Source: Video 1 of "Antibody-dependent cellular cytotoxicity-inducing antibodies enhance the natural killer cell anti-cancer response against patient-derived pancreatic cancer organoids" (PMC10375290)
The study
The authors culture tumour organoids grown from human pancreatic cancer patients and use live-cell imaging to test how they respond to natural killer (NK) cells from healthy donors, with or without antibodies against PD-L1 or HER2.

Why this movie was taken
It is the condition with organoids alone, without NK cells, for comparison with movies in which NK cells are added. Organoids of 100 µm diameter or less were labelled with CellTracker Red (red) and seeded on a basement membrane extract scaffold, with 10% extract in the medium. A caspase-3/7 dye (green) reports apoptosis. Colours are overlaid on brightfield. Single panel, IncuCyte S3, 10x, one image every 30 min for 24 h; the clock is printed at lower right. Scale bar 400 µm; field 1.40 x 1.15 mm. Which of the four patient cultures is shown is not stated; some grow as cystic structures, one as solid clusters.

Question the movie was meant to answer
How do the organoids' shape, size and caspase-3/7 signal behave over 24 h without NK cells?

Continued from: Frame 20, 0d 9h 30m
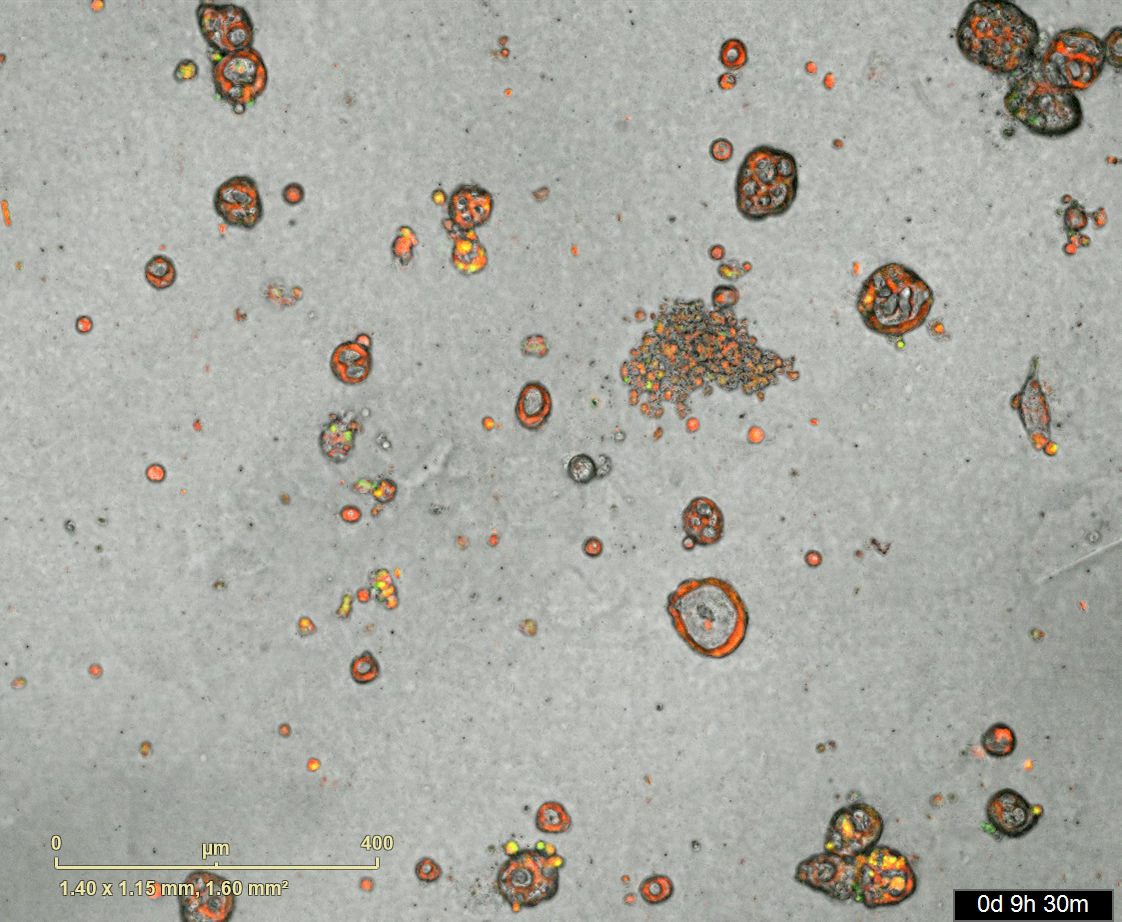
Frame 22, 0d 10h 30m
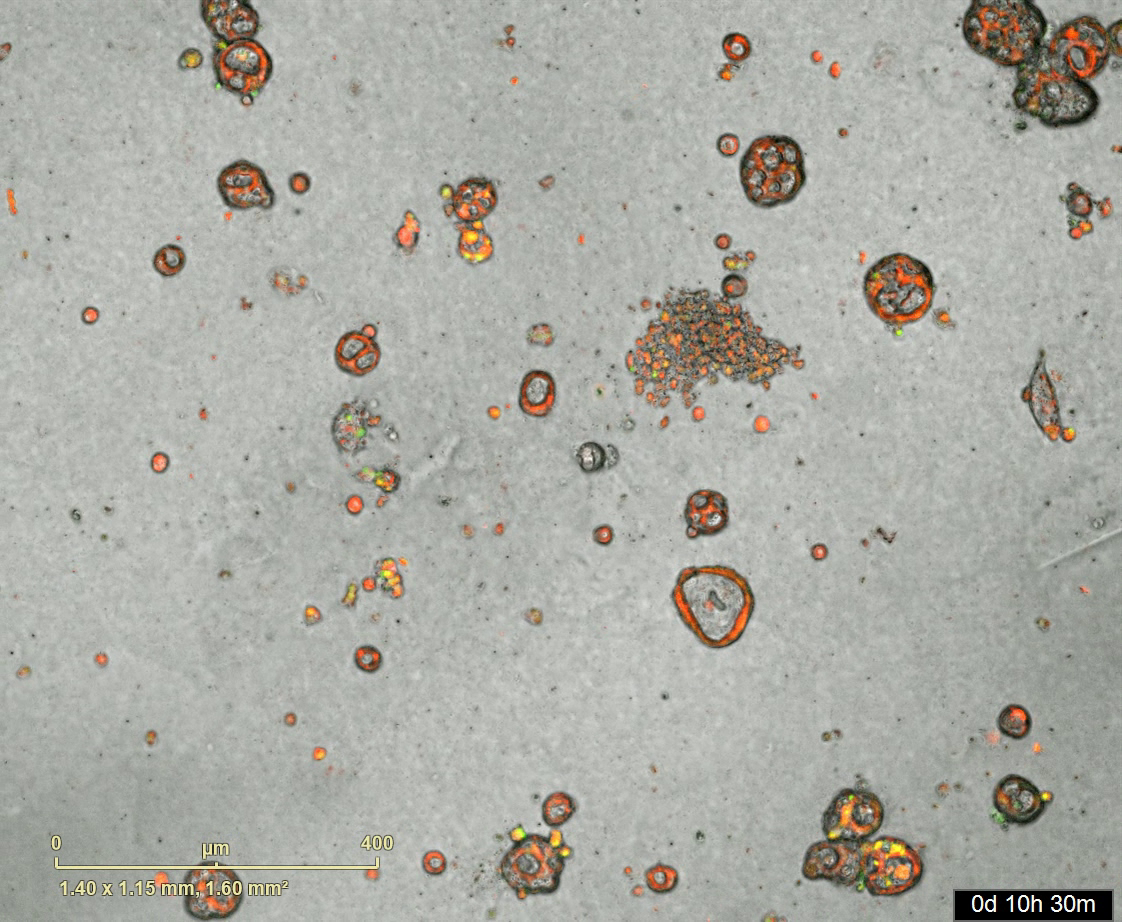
The organoids keep adjusting wall tension and shape while apoptosis stays patchy. The refilled cyst goes from rounded to a blunt triangle at almost constant size, with thinner, flatter CellTracker-bright sides between thicker corners. Little fluid has been gained or lost, so uneven contraction or local tethering probably shapes the wall. It remains continuous and without clear caspase signal.

The two-compartment organoid, irregular at 9 h 30, rounds up, turns a little further and becomes slightly more compact. A caspase-positive patch in its wall persists but shrinks to a small spot, possibly one cell dying and condensing while the surrounding epithelium stays sealed.

In the lower-right trio, the left member loses its point, so that pull was transient. Its right-hand neighbour remains studded with caspase-positive cells but holds together, with no obvious further spread.

The bottom-centre organoid becomes angular, but its lumen stays open and goes from round to slightly oval, so contraction has reshaped the wall without closing the cavity. Caspase-positive bodies remain outside its edge.

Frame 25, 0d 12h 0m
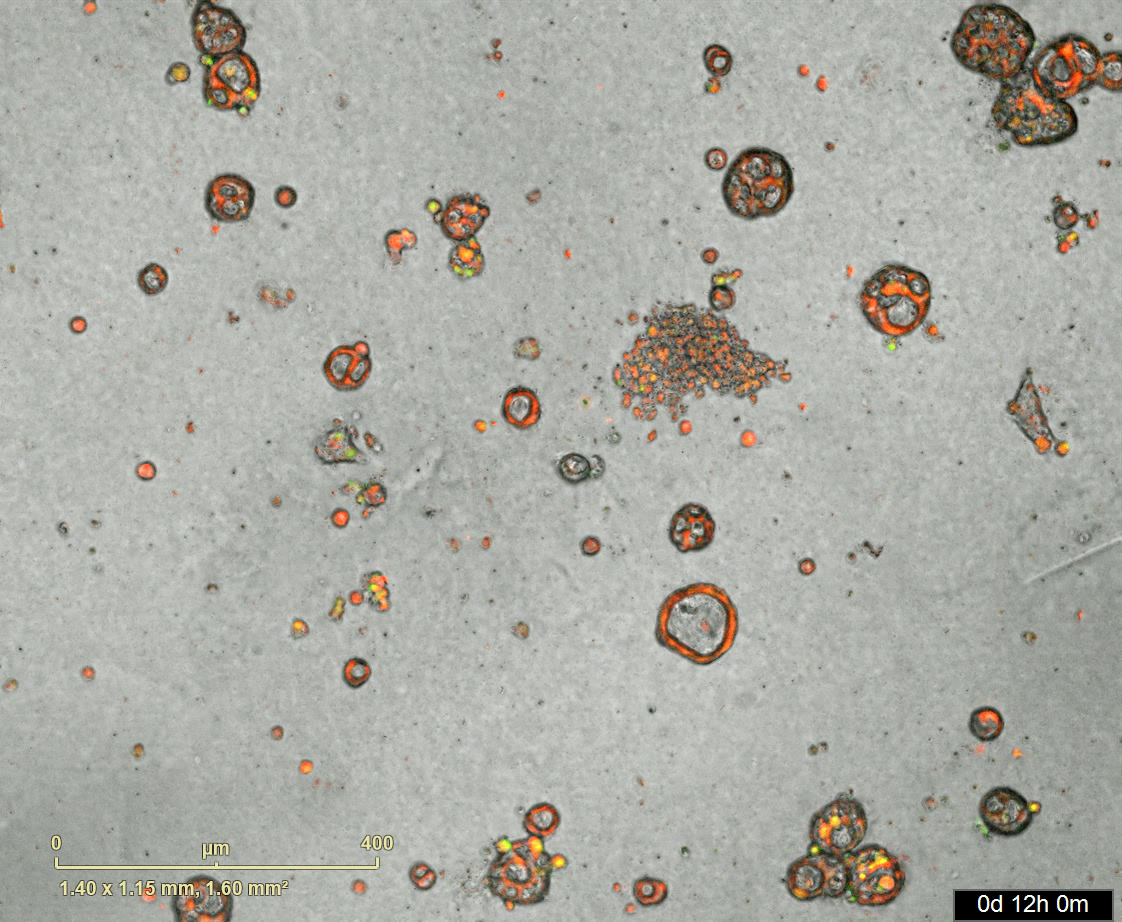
The surviving epithelia relax towards even wall tension, while one small organoid that has been dying for hours gives way. The refilled cyst rounds up by 12 h at nearly the same size, a little over 100 µm, and its CellTracker-bright wall becomes uniform. Fluid volume hardly changes, so the triangular shape was probably transient contraction or tethering, not wall damage. The smaller cyst below and left of the aggregate likewise turns from oval to round.

The two-compartment organoid keeps its outline, but by 11 h 30 a large lumen appears under an arched partition and becomes rounder by 12 h, with smaller lumens above. Turning or lumen merging could explain this. The caspase-positive body beneath stays put, so the wall no longer carries it.

In the vertically stacked pair left of and above the aggregate, the lower organoid kept a caspase-studded ring round a small lumen until 11 h 30. At 12 h the ring and lumen are gone, and about a quarter of its CellTracker signal is lost, leaving a granular body with caspase-positive patches. This suggests wall collapse after prolonged apoptosis, though a focus shift may contribute. The spindle stays drawn out, flaring only slightly at its base.

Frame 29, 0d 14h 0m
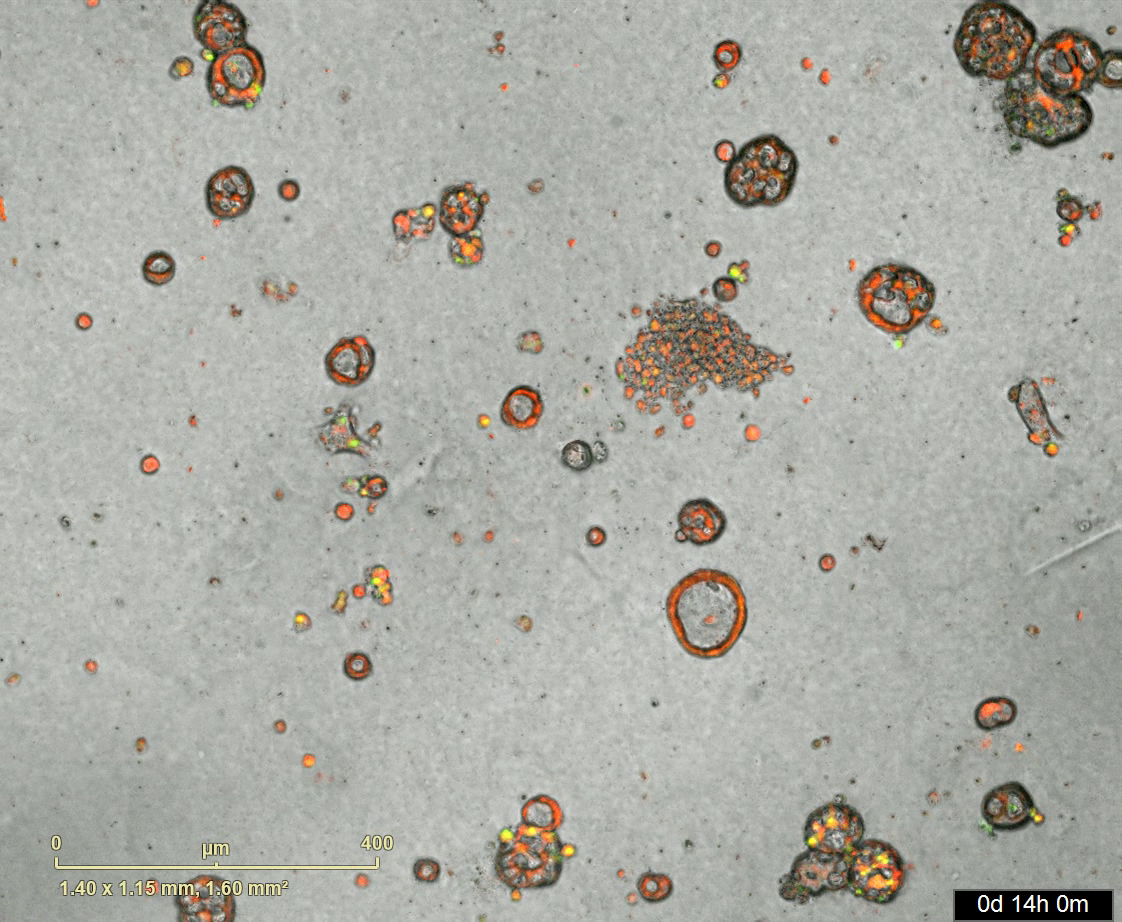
The intact epithelia keep turning and remodelling their lumens while apoptosis advances in the lower-right trio. In the two-compartment organoid, the small lumens at the top shift to the upper right and right as the whole pattern turns by roughly 30° in its first direction. The large lumen also widens and the outline grows slightly, so fluid accumulates during the turning. The paired-lumen organoid left of the aggregate keeps its two lumens, but one expands and presses the other into a narrow slit beside the partition, as unequal filling would do. The refilled cyst lengthens to about 104 × 113 µm with its CellTracker-bright wall sealed, so it probably gains a little fluid.

In the trio, the left member loses its ringed lumen at 13 h 30 and pushes out a granular lump with little caspase signal, while the upper one gains several caspase-positive spots.

The stacked pair's lower organoid stays without ring or lumen. Its remaining CellTracker is gathered in one caspase-positive mass, so its collapse is lasting rather than a change of focus. Beside it, a small cluster spreads towards the pair, probably by adhesion and crawling.

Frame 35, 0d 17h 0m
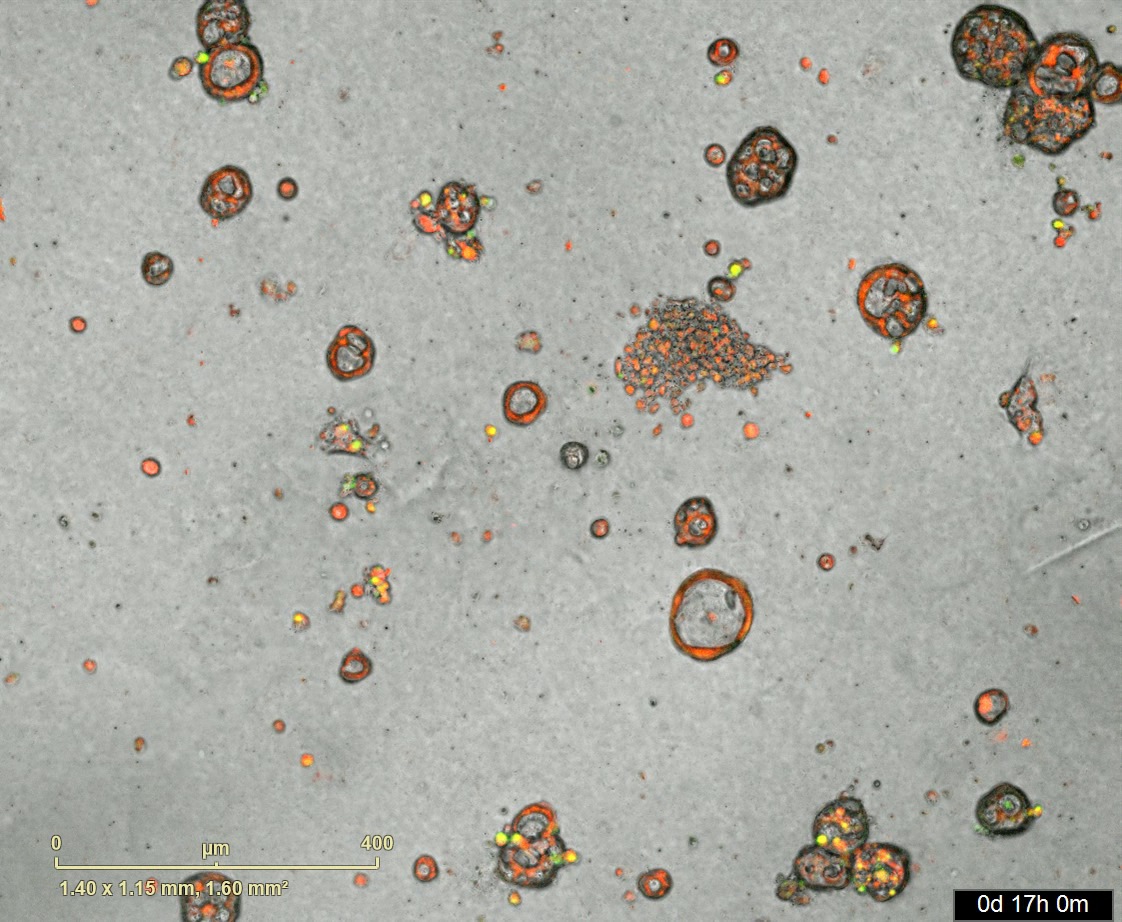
The intact epithelia keep turning and reshaping their lumens, while damaged organoids shed or regather cells. In the two-compartment organoid, the smaller lumens shift step by step from upper right through the right side to lower right, turning by about 80° in 3 h, and its outline holds. The caspase-positive body beneath stays put, so it lies outside the turning wall. In the paired-lumen organoid left of the aggregate, the partition swings from upright to oblique and both lumens remain. In the upper-left pair, the lower organoid loses its last small side lumen by about 16 h and becomes one ring around one cavity, so its lumens have probably merged.

The large cyst widens slightly, to about 107 × 118 µm. The dark, caspase-negative body seen in or over its lumen since about 6 h 30 now lies against one side of the wall, perhaps a rounded cell or detached material.

In the lower-right trio, caspase signal steps up at about 15 h and then holds. The left member regains a rounded form with lumens, leaving a lump outside, while its right-hand neighbour stays studded with caspase-positive cells. The small cluster reaches the stacked pair and compacts against it, consistent with adhesion. The former spindle shortens abruptly after 16 h, probably by contracting or releasing an attachment.

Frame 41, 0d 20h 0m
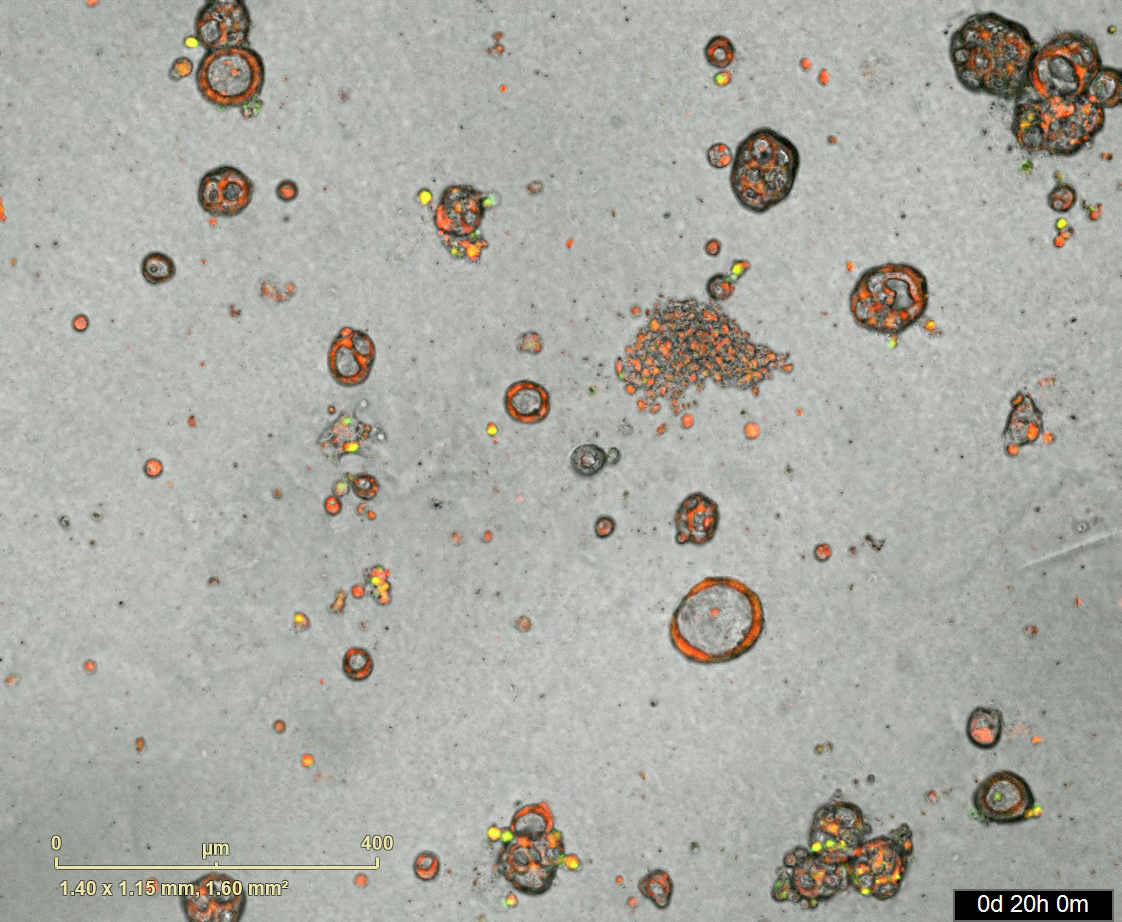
The surviving epithelia keep rotating and consolidating their lumens. In the two-compartment organoid, the smaller lumens continue round from lower right to lower left while the broad lumen swings to the top and becomes crescent-shaped. This keeps the earlier direction and supports rotation; the caspase-positive body beneath does not follow. The outline also flattens into an oval, so the wall is deforming as well as turning.

The large cyst goes from tall to obliquely oval, about 116 × 107 µm, with a CellTracker-bright, caspase-negative wall. Its size rises only slightly, and the body in its lumen is gone from view by 20 h.

Above and right of the trio, a multi-lumen organoid resolves by about 18 h 30 into a ring around one lumen. Caspase signal persists inside, possibly a dying cell shed into the lumen.

The trio's left and right members become lobed or angular, but caspase signal does not clearly spread, so cohesion is changing more than apoptosis. The former spindle loses its process and keeps changing shape, with rounded, CellTracker-bright cells at its base.

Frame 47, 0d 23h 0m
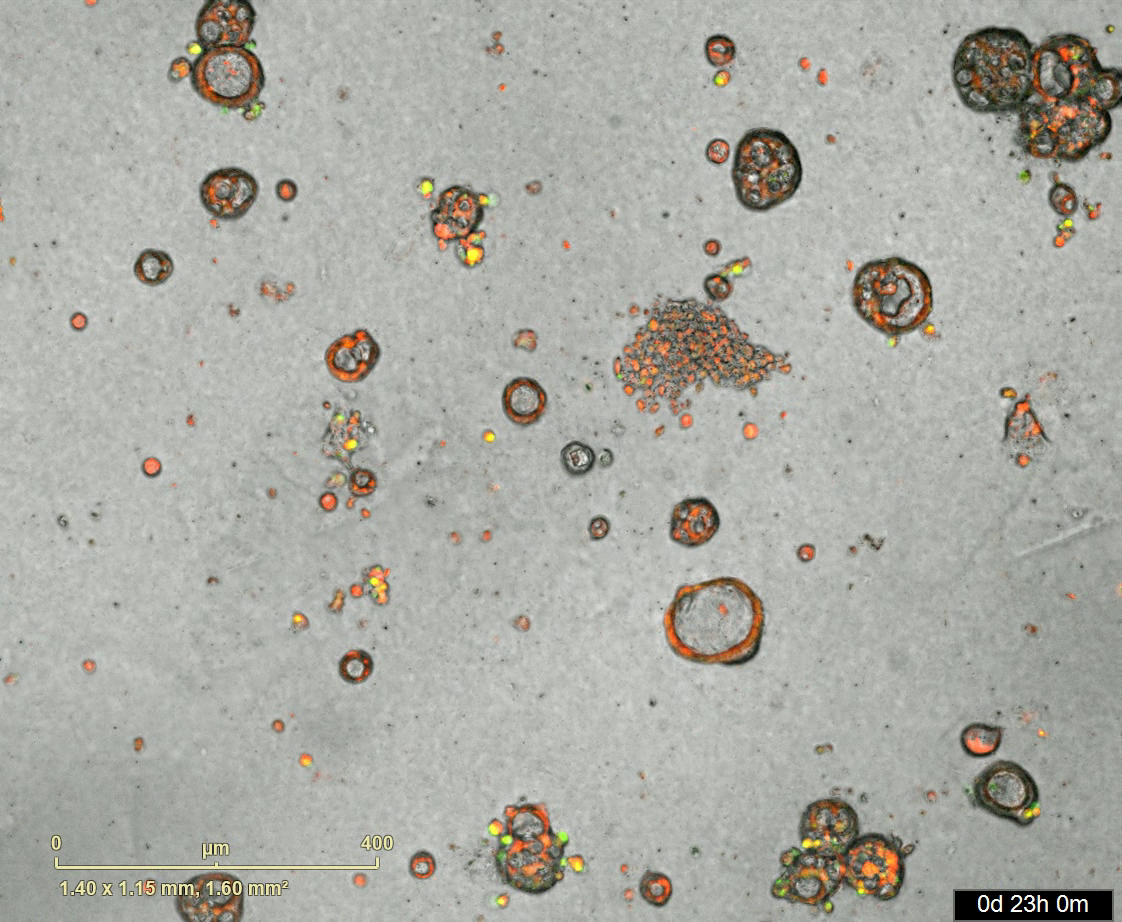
The epithelia are regaining cohesion, with little new apoptosis. In the lower-right trio, all three members become rounded again and the left one shows a ringed lumen, so their lobing at 20 h was reversible. Caspase signal remains around their edges and junctions and in spots within the right member. The lobed organoid between the aggregate and the large cyst also rounds up.

The two-compartment organoid goes from oval to nearly round as its broad lumen swings from the top to the right, continuing the earlier rotation. The caspase-positive body still stays beneath it.

The large cyst enlarges by about a tenth in outline, to about 127 × 112 µm, and gains blunt corners. Its CellTracker-bright wall stays closed and caspase-negative, so fluid entry under uneven tension or tethering fits better than damage.

In the ringed organoid above and right of the trio, the caspase-positive body moves from the middle of the lumen to its wall by 21 h and disappears at 23 h, perhaps breaking up or leaving focus. A new caspase-positive spot shows in the ringed organoid of the upper-right cluster by 23 h. The former spindle spreads into a tent with two drawn-out legs, suggesting renewed adhesion and traction rather than steady retraction.

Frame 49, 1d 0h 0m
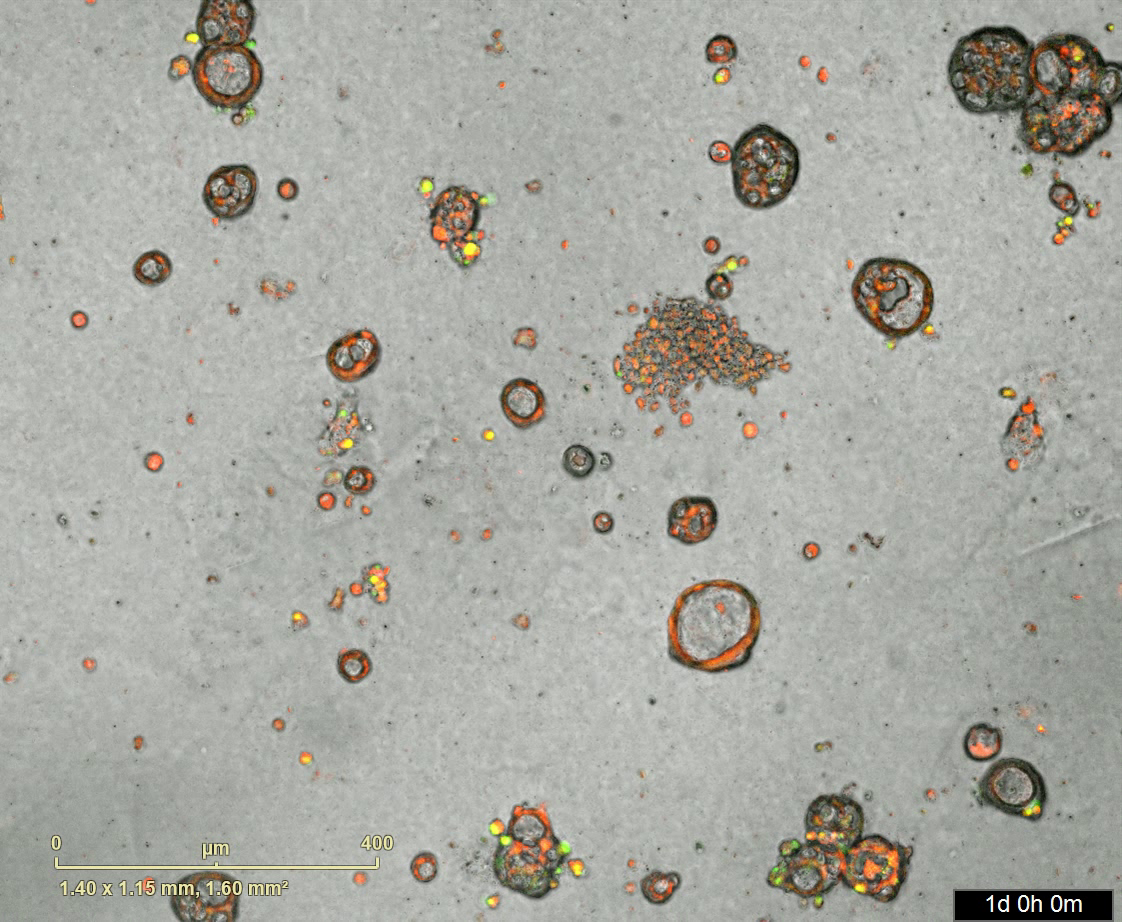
The surviving epithelia keep turning and balancing wall tension to the end, with little new apoptosis. In the two-compartment organoid, the broad lumen moves from the right to the lower right, continuing the earlier rotation, while the outline lengthens slightly. The large cyst goes from wide to nearly round, about 118 × 117 µm, with little change in projected area. Its CellTracker-bright wall stays closed and caspase-negative, so uneven contraction or tethering probably eased without fluid loss.

The paired-lumen organoid left of the aggregate closes a notch and becomes a smooth oval. The tent's legs retract into a teardrop, suggesting released attachments. Caspase signal stays mainly around the trio and bottom-centre organoid, and the recent spot in the upper-right cluster persists.

Over 24 h without NK cells, this culture therefore shows reversible changes in size and shape, net enlargement of intact organoids, and patchy apoptosis. Outside the aggregate, caspase-positive area ends several times larger than it began, mostly in rim cells, small clusters and the trio, so the baseline is not flat. Deflation, lobing or lumen loss alone would not demonstrate NK killing; caspase spread through large walls, beyond this baseline, would be stronger evidence.

